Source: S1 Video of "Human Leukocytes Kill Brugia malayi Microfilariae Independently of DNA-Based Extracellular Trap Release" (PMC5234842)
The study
The authors culture microfilariae (Mf, the blood-circulating larval stage) of the human filarial parasite Brugia malayi, isolated from the peritoneal cavity of infected gerbils, with white blood cells freshly isolated from healthy U.S. donors. They ask how the cells respond to the worms and what happens to the worms. Neutrophils (polymorphonuclear leukocytes, PMNs) can respond to some pathogens by expelling DNA loaded with proteins, called neutrophil extracellular traps.

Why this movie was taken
It belongs to the initial experiments, in which live Mf and human PMNs were incubated together with SYTOX Orange, a dye that binds DNA but cannot cross intact cell membranes. It was recorded 16 hours into the co-incubation, in a single panel. The view is in white light, where SYTOX Orange signal appears pink. No clock or scale bar is visible in the two frames seen; frame interval, magnification and whether serum was present are not stated for this movie.

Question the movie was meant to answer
After hours together with human neutrophils, where is SYTOX-stained DNA found, and how do the worms move and behave relative to it and to the cells?

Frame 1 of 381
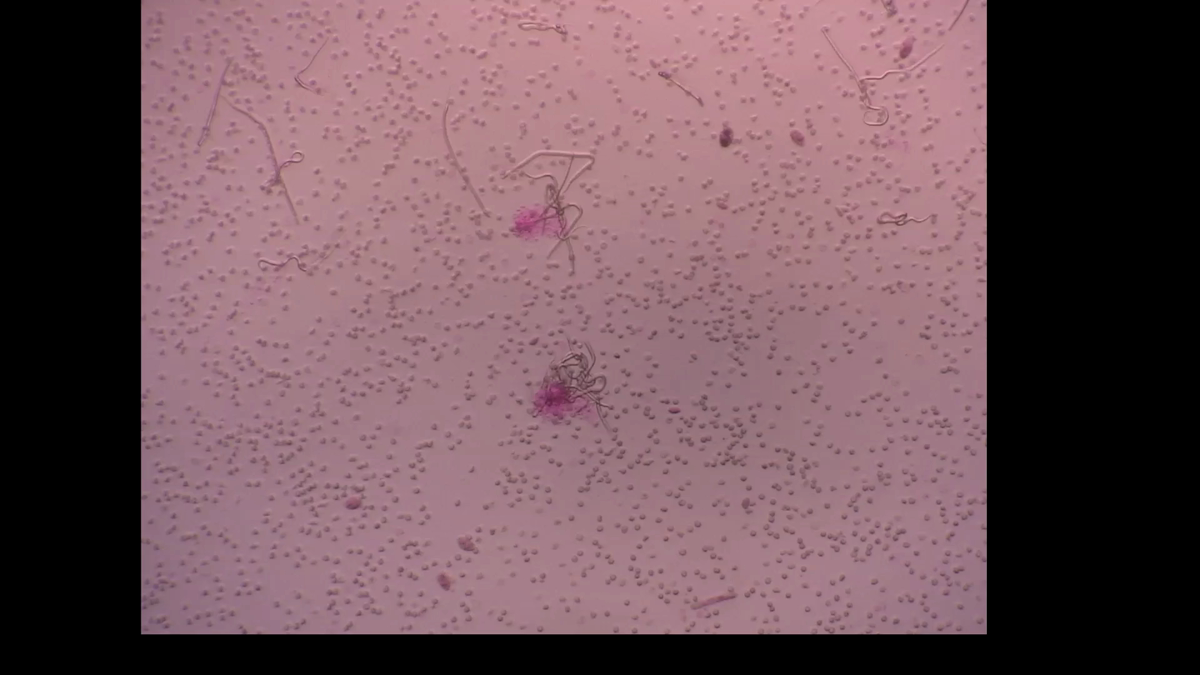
Two organisms share this dish: *Brugia malayi* microfilariae, slender larvae that normally circulate in human blood by muscular bending, and human neutrophils, short-lived phagocytes far smaller than the worms. Because a neutrophil cannot engulf such a target, it must attack from outside, by attaching and degranulating or by expelling chromatin carrying granule proteins as extracellular traps. SYTOX Orange enters only where membranes have failed or DNA lies outside cells, so it tests where DNA has been released and whether the worms stay intact.

At 16 hours, massed DNA is concentrated at two worm aggregates. Each tangle of microfilariae has a diffuse SYTOX-positive cloud on one side, many cell widths across and frayed at its edge, with worm bodies running into it. That texture fits pooled neutrophil chromatin, although a clump of dead cells or DNA from a damaged worm could contribute. Much fainter patches lie elsewhere. The scattered round cells, presumably neutrophils, show no obvious stain, but white light reveals only dense dye: in a fluorescence series from the same study, most cells of this size became SYTOX-positive within hours while looking ordinary in transmitted light. Individual cell death therefore cannot be judged here. The few larger stained oval bodies are probably dead embryos or other cells carried over from the gerbil. One still cannot show whether the DNA holds the worms or whether they are alive; their movement will test both.

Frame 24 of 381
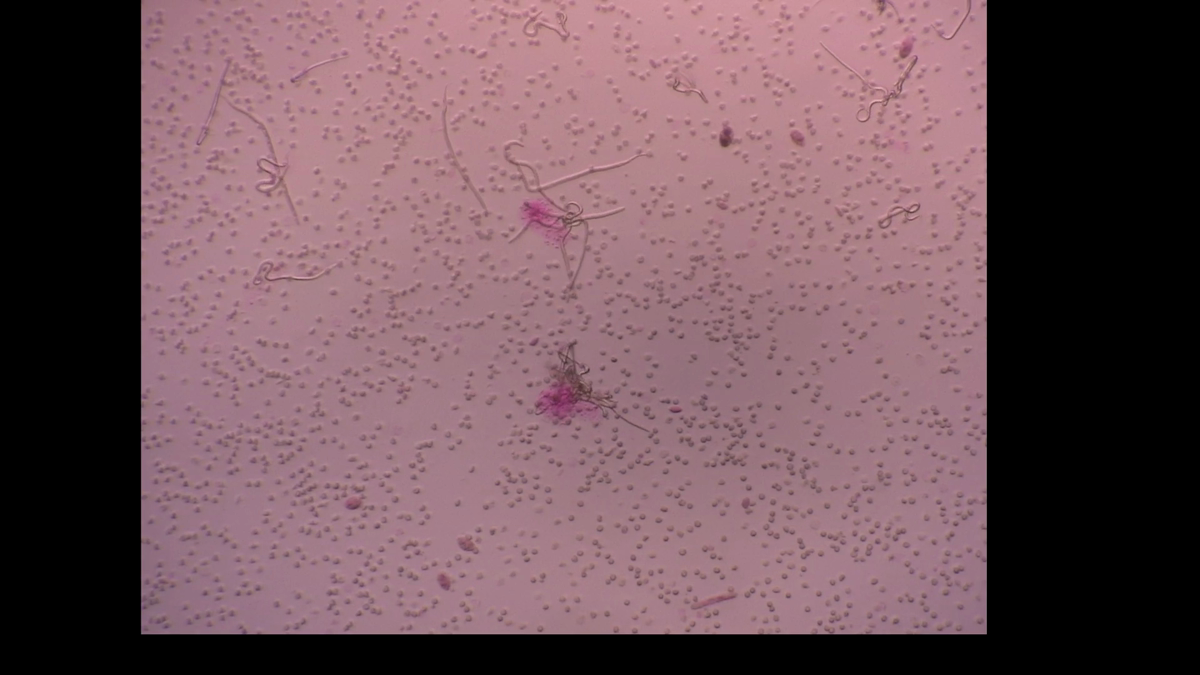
The microfilariae are alive and their body-wall muscle is working: within the two aggregates, free ends swing, fold and straighten while the bodies keep crossing at a common knot. The angular loop over the upper knot is mostly a long bystander worm. Around frame 13 one of its ends dips to the edge of the upper SYTOX-positive cloud, then sweeps across and comes clear within a few frames as the body opens out, with no visible strand following. Touching exposed DNA therefore need not hold a larva, though their depths are unresolved. In the lower group, splayed loops draw into a tighter bundle as one worm extends out. Sixteen hours with neutrophils and exposed DNA has not paralysed these larvae.

The SYTOX-positive material stays with each knot and changes shape as the worms pull. The upper mass now shows a dense part and a fainter part beneath the crossing bodies, joined, so it behaves like a soft, cohesive mass stuck to them. Sticky chromatin is probably helping to hold the worms, though entanglement alone could also do so. Worms away from the clouds also coil with little net travel, so staying in place does not by itself prove trapping. The scattered neutrophils do not move, which rules out stage drift as the cause of the worms' motion; they are probably attached to the dish, so weak flow is not excluded.

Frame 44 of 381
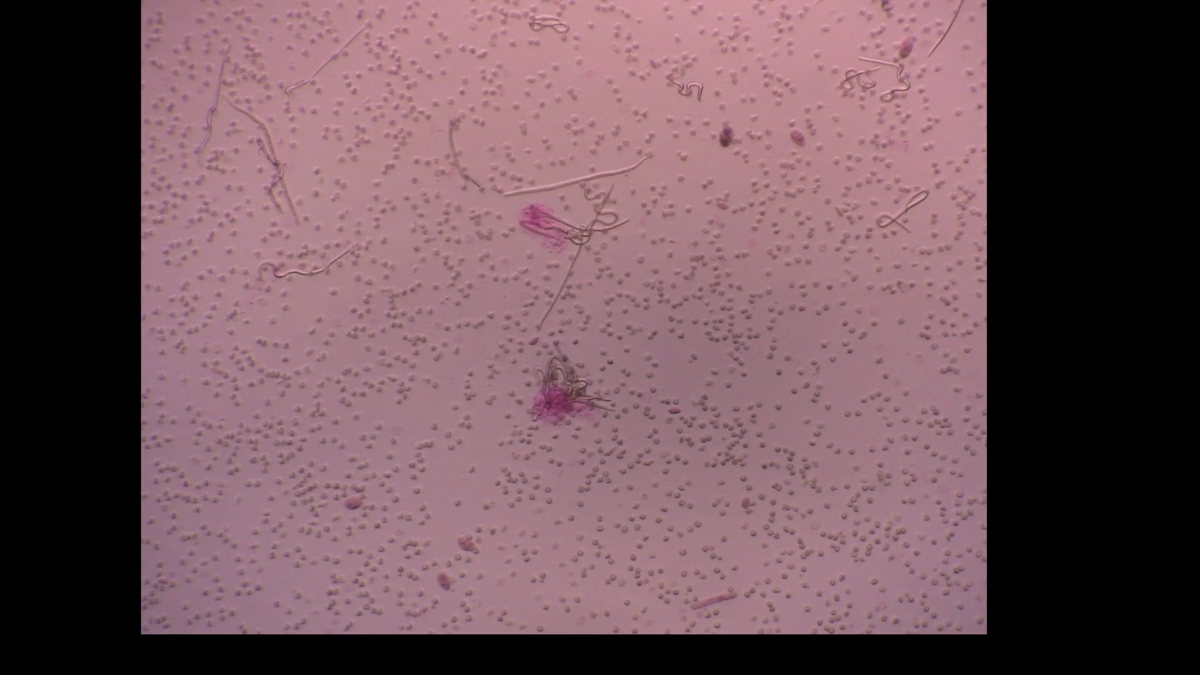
The knotted microfilariae keep bending vigorously but do not get away: their free ends sweep through wide arcs while some part of each body stays at the knot. In the upper group, one of two worms hanging below the knot swings out to the side and then loops back, while the other reaches straight toward the lower group. In the lower group, protruding ends sweep and then fold back into a compact bundle. This pattern suggests tethering, with intact muscle working against a local hold.

An end that stuck out beyond the upper SYTOX-positive cloud folds into a hairpin and comes to lie lengthwise along the DNA. The dense and faint parts close up along these parallel bodies, which gives the cloud a streaked look, yet its overall proportions hardly change and it does not disperse. Worms running through fibrous chromatin, or chromatin pulled along them, would both look like this, and tangling probably shares the load.

The long bystander straightens and lies clear of the upper knot. The neutrophils nearby stay put, with no sign of new recruitment. That says little about whether the worms attract them, because human neutrophils in culture typically enter apoptosis within 24 hours (PMC11706505) and these may be spent.

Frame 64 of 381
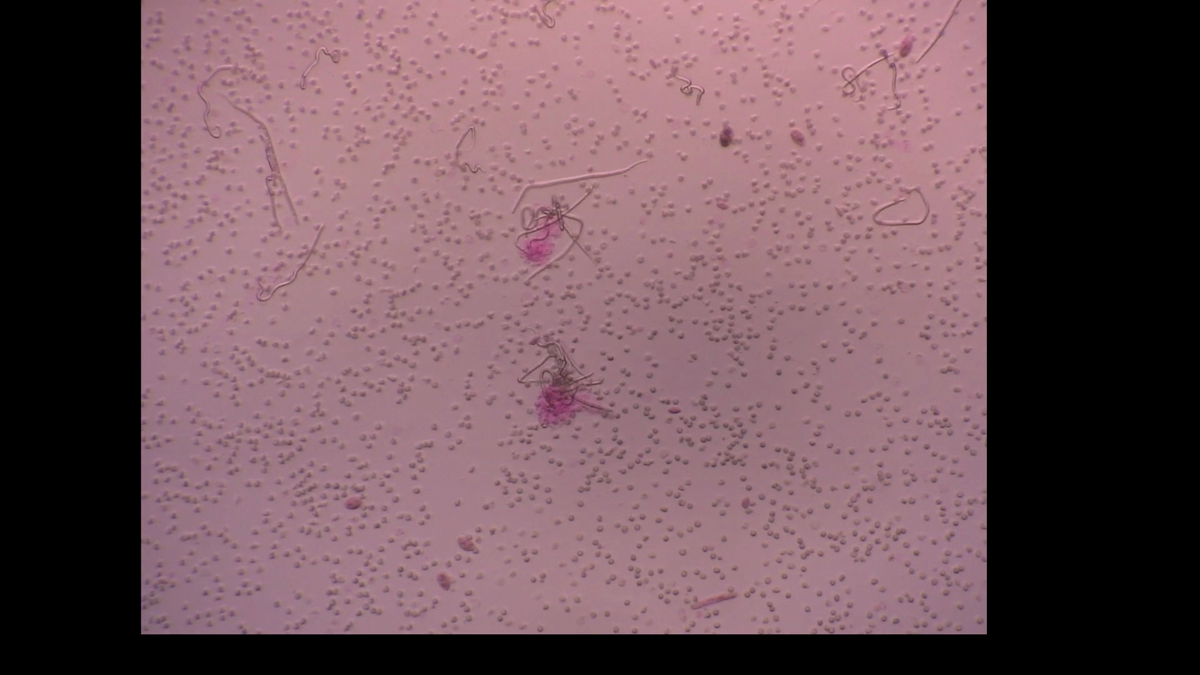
The upper microfilariae switch from reaching outward to coiling over the exposed DNA, and they still do not get free. The worm that had stretched toward the lower group sweeps sideways, then folds back and curves around the knot, so that reach was a bending stroke that covered no ground.

As the worms fold, the SYTOX-positive cloud bunches up, covering about a fifth less area, and swings about three cell widths round to the other side of the knot with them. Moving with the worms supports a cohesive mass attached to them, as expected of tangled chromatin, though worms pushing it together or lying over it could look the same. The lower worms splay into angular loops while their cloud hardly moves, so it may be stuck to the dish or simply pulled from several sides.

Worms outside the clouds also bend and open their loops, including the long bystander, which kinks at one end. With no obvious difference in vigour, nothing here suggests paralysis. Those outside worms also cover no ground, however, so restraint by DNA is not yet separated from ordinary bending in place. The neutrophils remain in place.

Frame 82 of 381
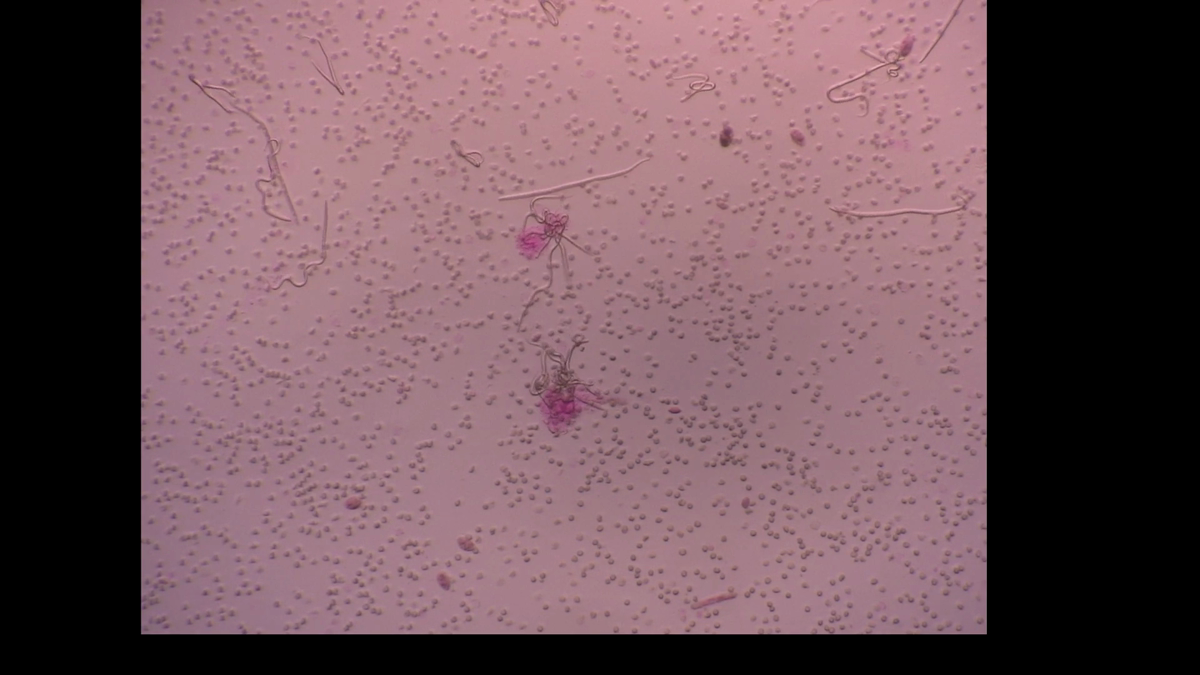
The upper microfilariae uncoil and push outward again, and the hold at their crossing point survives another full bending cycle. The body that had curved around the knot swings down toward the lower group, while another arches up and over beside the cloud; neither pulls out.

As the worms spread, the SYTOX-positive material again shows two joined lobes, a dense one beside the knot and a fainter one among the crossing bodies themselves. This is the two-part arrangement present before the worms folded over it, so it need not be newly released DNA, and its return shows that the mass kept its organisation through the folding. DNA at the crossing point is what a chromatin tether would need, and it strengthens that reading. Mechanical entanglement still cannot be excluded.

The lower worms gather upright, then spread with curled tips, while their cloud again hardly shifts. Away from the clouds, one worm snaps from a closed loop to nearly straight and another folds into a tight loop. Those worms thus change posture over their whole length, whereas the knotted ones mainly swing their ends. The neutrophils show no obvious movement toward either group.

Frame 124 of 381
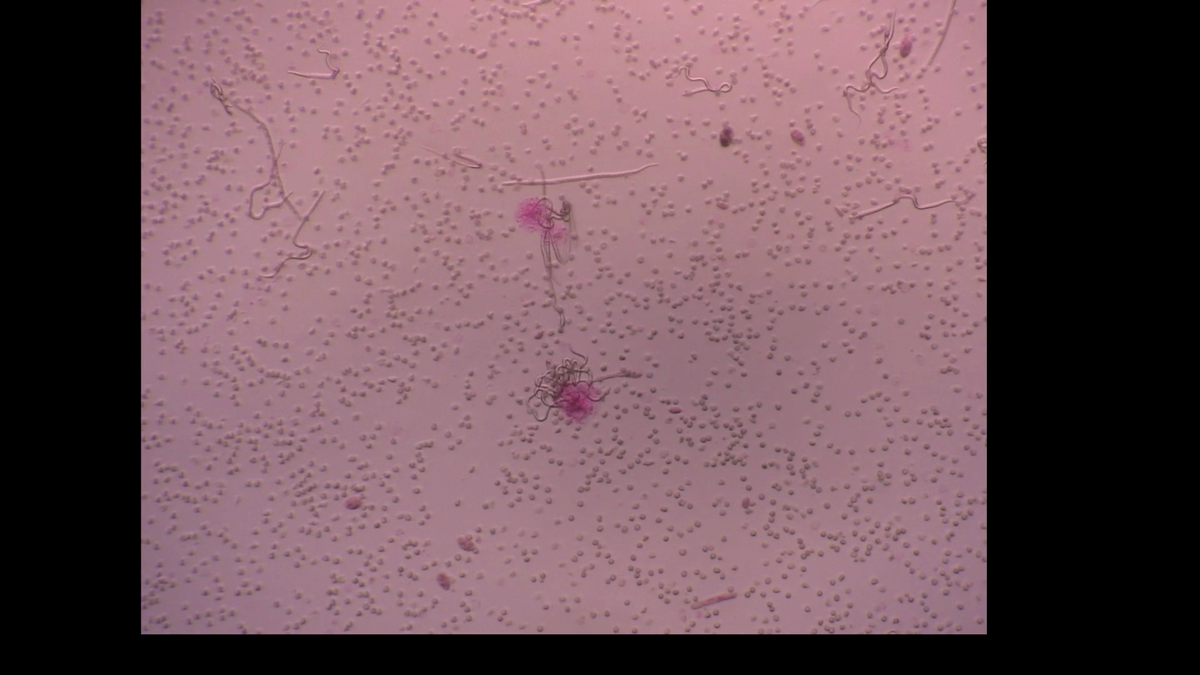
The microfilariae of the two aggregates come into contact and then part, so neither exposed DNA nor contact fuses the groups here. The long body hanging from the upper knot extends until its end reaches the lower worms, then kinks back sharply while its other part stays held, and finally straightens downward again, short of contact. Chromatin stickiness therefore seems local: a brief touch does not capture a worm, whereas bodies already threaded through the SYTOX-positive mass stay put.

Around the time of contact, the lower cloud moves about three cell widths, mostly sideways and partly toward the upper group, and becomes rounder. The shift toward the upper group is later lost but the sideways one remains, which argues against my earlier suggestion that it is stuck to the dish. The visiting worm may have tugged it, but its own worms, now coiled tightly around it, could have drawn it in. A row of bead-like bodies at its margin travels with it; these are probably neutrophils attached to worm or DNA, though tight worm coils could look similar. The upper cloud's two lobes persist and pivot around the knot as the worms bend, behaving as one linked, deformable mass.

Worms elsewhere keep coiling and uncoiling, and nearby neutrophils neither gather nor visibly take up dye.

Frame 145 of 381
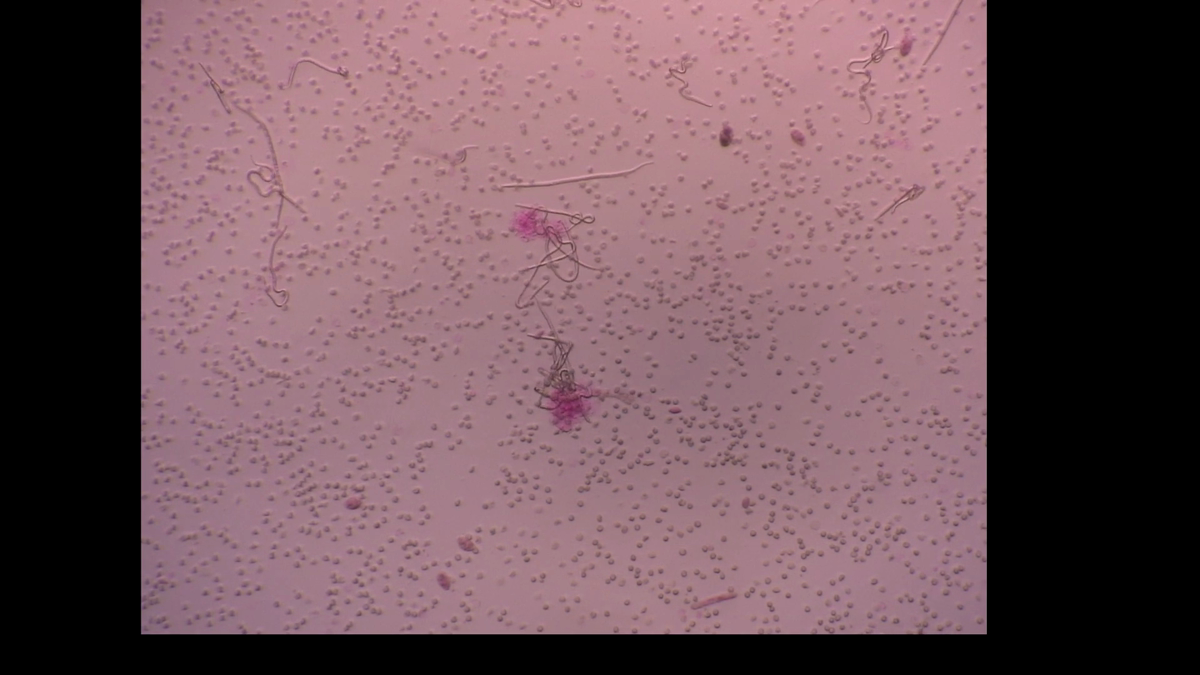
The microfilariae in both aggregates unfold away from their SYTOX-positive masses while their bases stay engaged. The lower worms, which had been coiled around their cloud, uncoil stepwise into a column reaching toward the upper group, leaving the DNA gathered at the column's base. The cloud also shifts slightly back, away from the upper group, and regains a ragged edge. The coiled worms were therefore probably helping to compact and displace it, so its position partly reflects their posture.

In the upper group, the straight hanging body folds into a hairpin, then several lengths splay and cross. That straight strand was probably more than one worm aligned in parallel, rather than the single long body I described. The two-lobed cloud hardly moves during this splaying, consistent with worms held near one end and free to bend beyond it.

Away from the clouds, one worm folds from extended to a hairpin and another straightens, so bending is still comparable in worms with no visible DNA around them. The neutrophils remain scattered, with no visible change in staining.

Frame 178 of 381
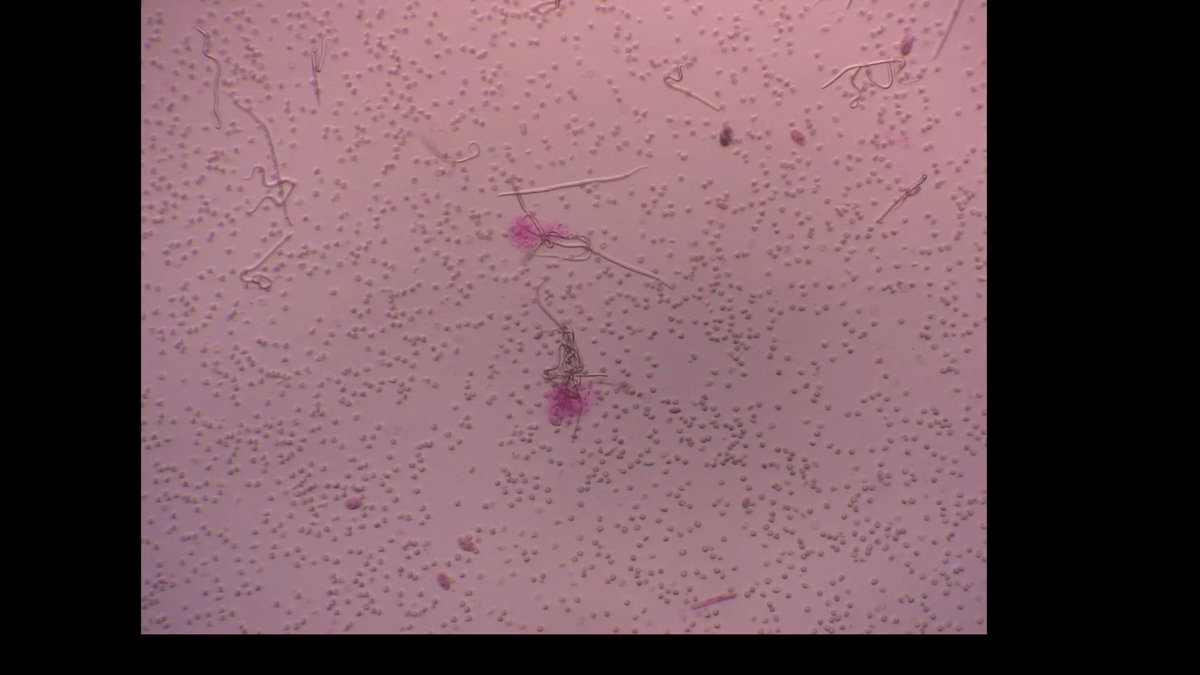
The upper microfilariae swing their free ends to opposite sides of the held region, while the hold itself stays put. Their loops first gather beneath the knot; one end then reaches up to the long bystander, and another length unfolds into a straight reach away from it. The bodies now cross between the two SYTOX-positive lobes, supporting the idea that they are gripped partway along where DNA surrounds them, although worm-on-worm tangling could still anchor them.

The bystander kinks sharply around the time of this reach, then straightens almost in place, so brief contact again fails to capture a worm. The kink could be its own muscular bending.

The lower worms stay bundled: one tip extends toward the upper group, and another projects from the far side of the cloud, as if threaded through or beneath it. In an overlapping chain of unstained worms elsewhere, a lower member coils and comes away from its neighbours, as expected if DNA adds to the restraint. Other unstained worms, however, stay crossed with no visible DNA cloud, so overlap alone can also persist and the comparison is weak. The neutrophils show no visible response.

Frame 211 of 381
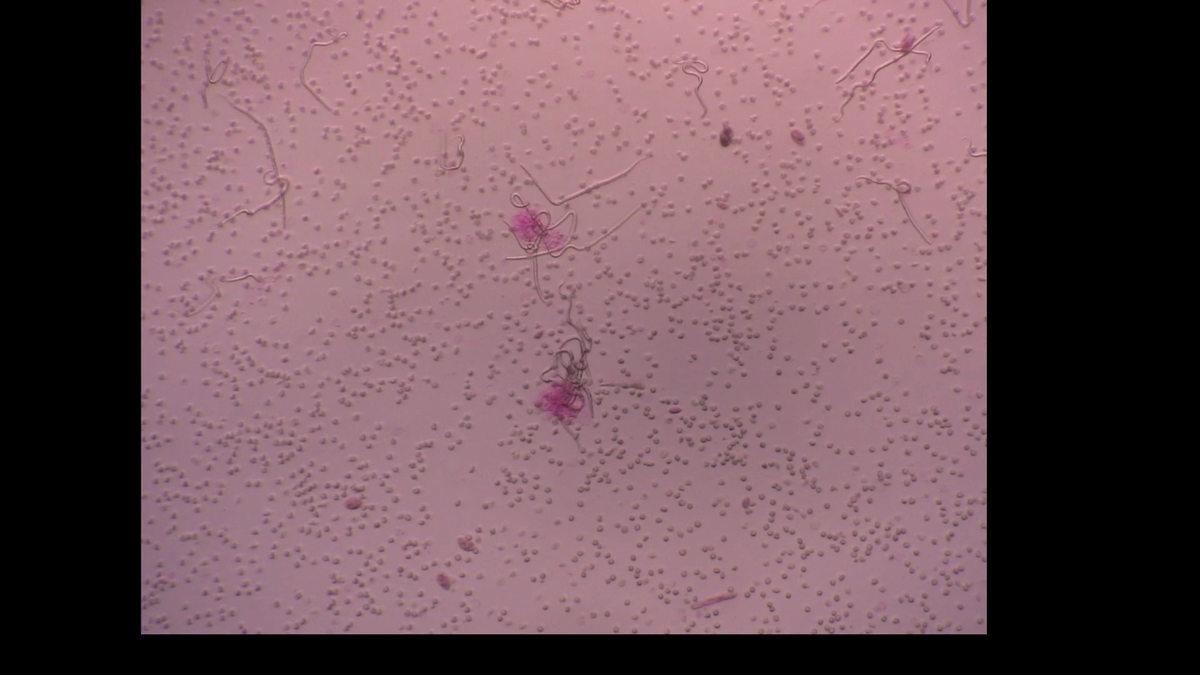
The two knots of microfilariae touch and separate twice, and neither encounter captures a worm. At the first contact the lower SYTOX-positive mass shifts between two and three cell widths toward the upper group and compacts; at the second it moves less, and each time it slides back as the ends part. That timing would fit a pull through the touching worms, which lie nearly straight between the knots during the first contact. The lower worms' own folding could also draw the mass in. The upper cloud moves slightly the same way rather than toward the lower group, so the two masses are not simply drawn together.

In the upper group, loops gather over the DNA and then splay. One long body swings its far end from one side to the other while a free end shows across the knot, which fits a worm held midway along its length, though that end could belong to a neighbour.

The bystander hooks at one tip, and the bend then appears farther along its body without visible contact. This points to its own muscle producing the kinks I had tentatively linked to touch. Away from the clouds, a tightly coiled worm straightens out fully, while the scattered neutrophils show no visible recruitment.

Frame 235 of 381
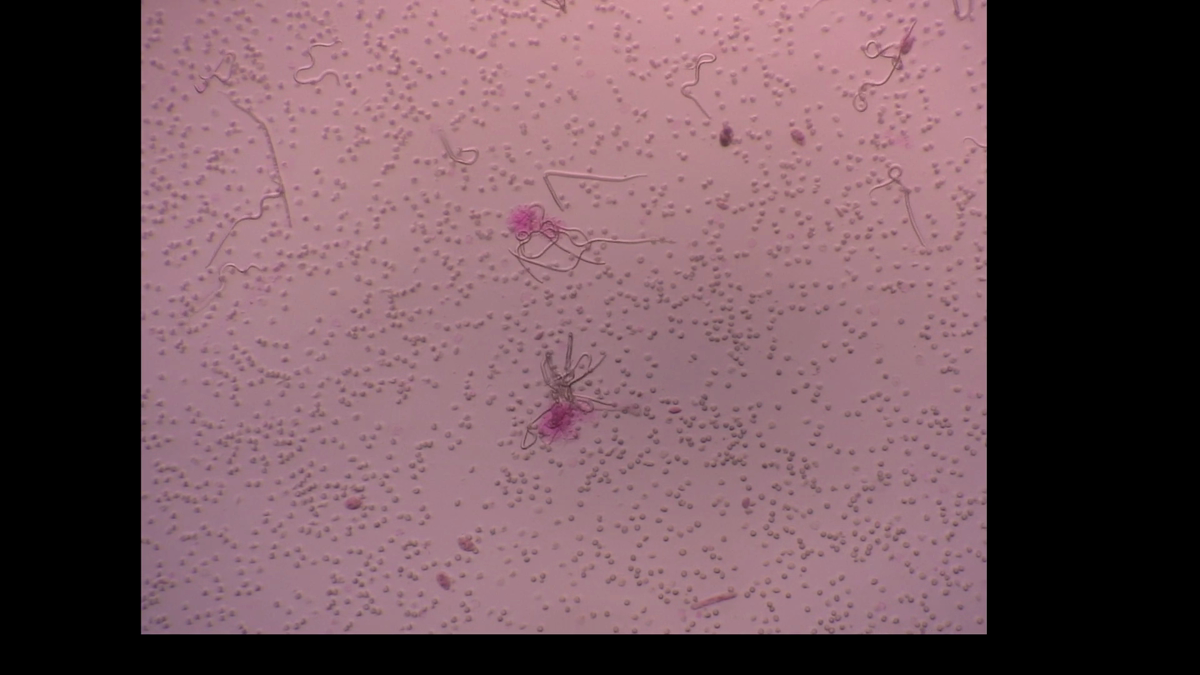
The microfilariae of the two knots touch tip to tip once more and pull apart, and again neither group captures the other. The contact outlasts a brief flick, yet the lower SYTOX-positive mass stays put while it lasts. It slides away by more than two cell widths only as the lower worms withdraw, splay into stiff loops and fold a hairpin on its far side. Contact is therefore not what moves the mass this time; the knot's own muscle is the likelier cause.

In the upper group, a loop rises to the bystander and drops back, while the bystander bends sharply toward the knot. A long free end swings round beneath, yet the cloud hardly moves, so these worms still bend around a steady hold.

A slender, faintly stained strand beside the lower knot, about a third of a worm's length and thicker at its tip, shifts with it. It has been attached since about frame 64 and follows the knot without bending like a worm. It may be DNA drawn out with cells stuck to it, or part of a damaged worm or its sheath, so not every larva is necessarily intact. Worms away from the clouds still coil, and the neutrophils stay scattered.

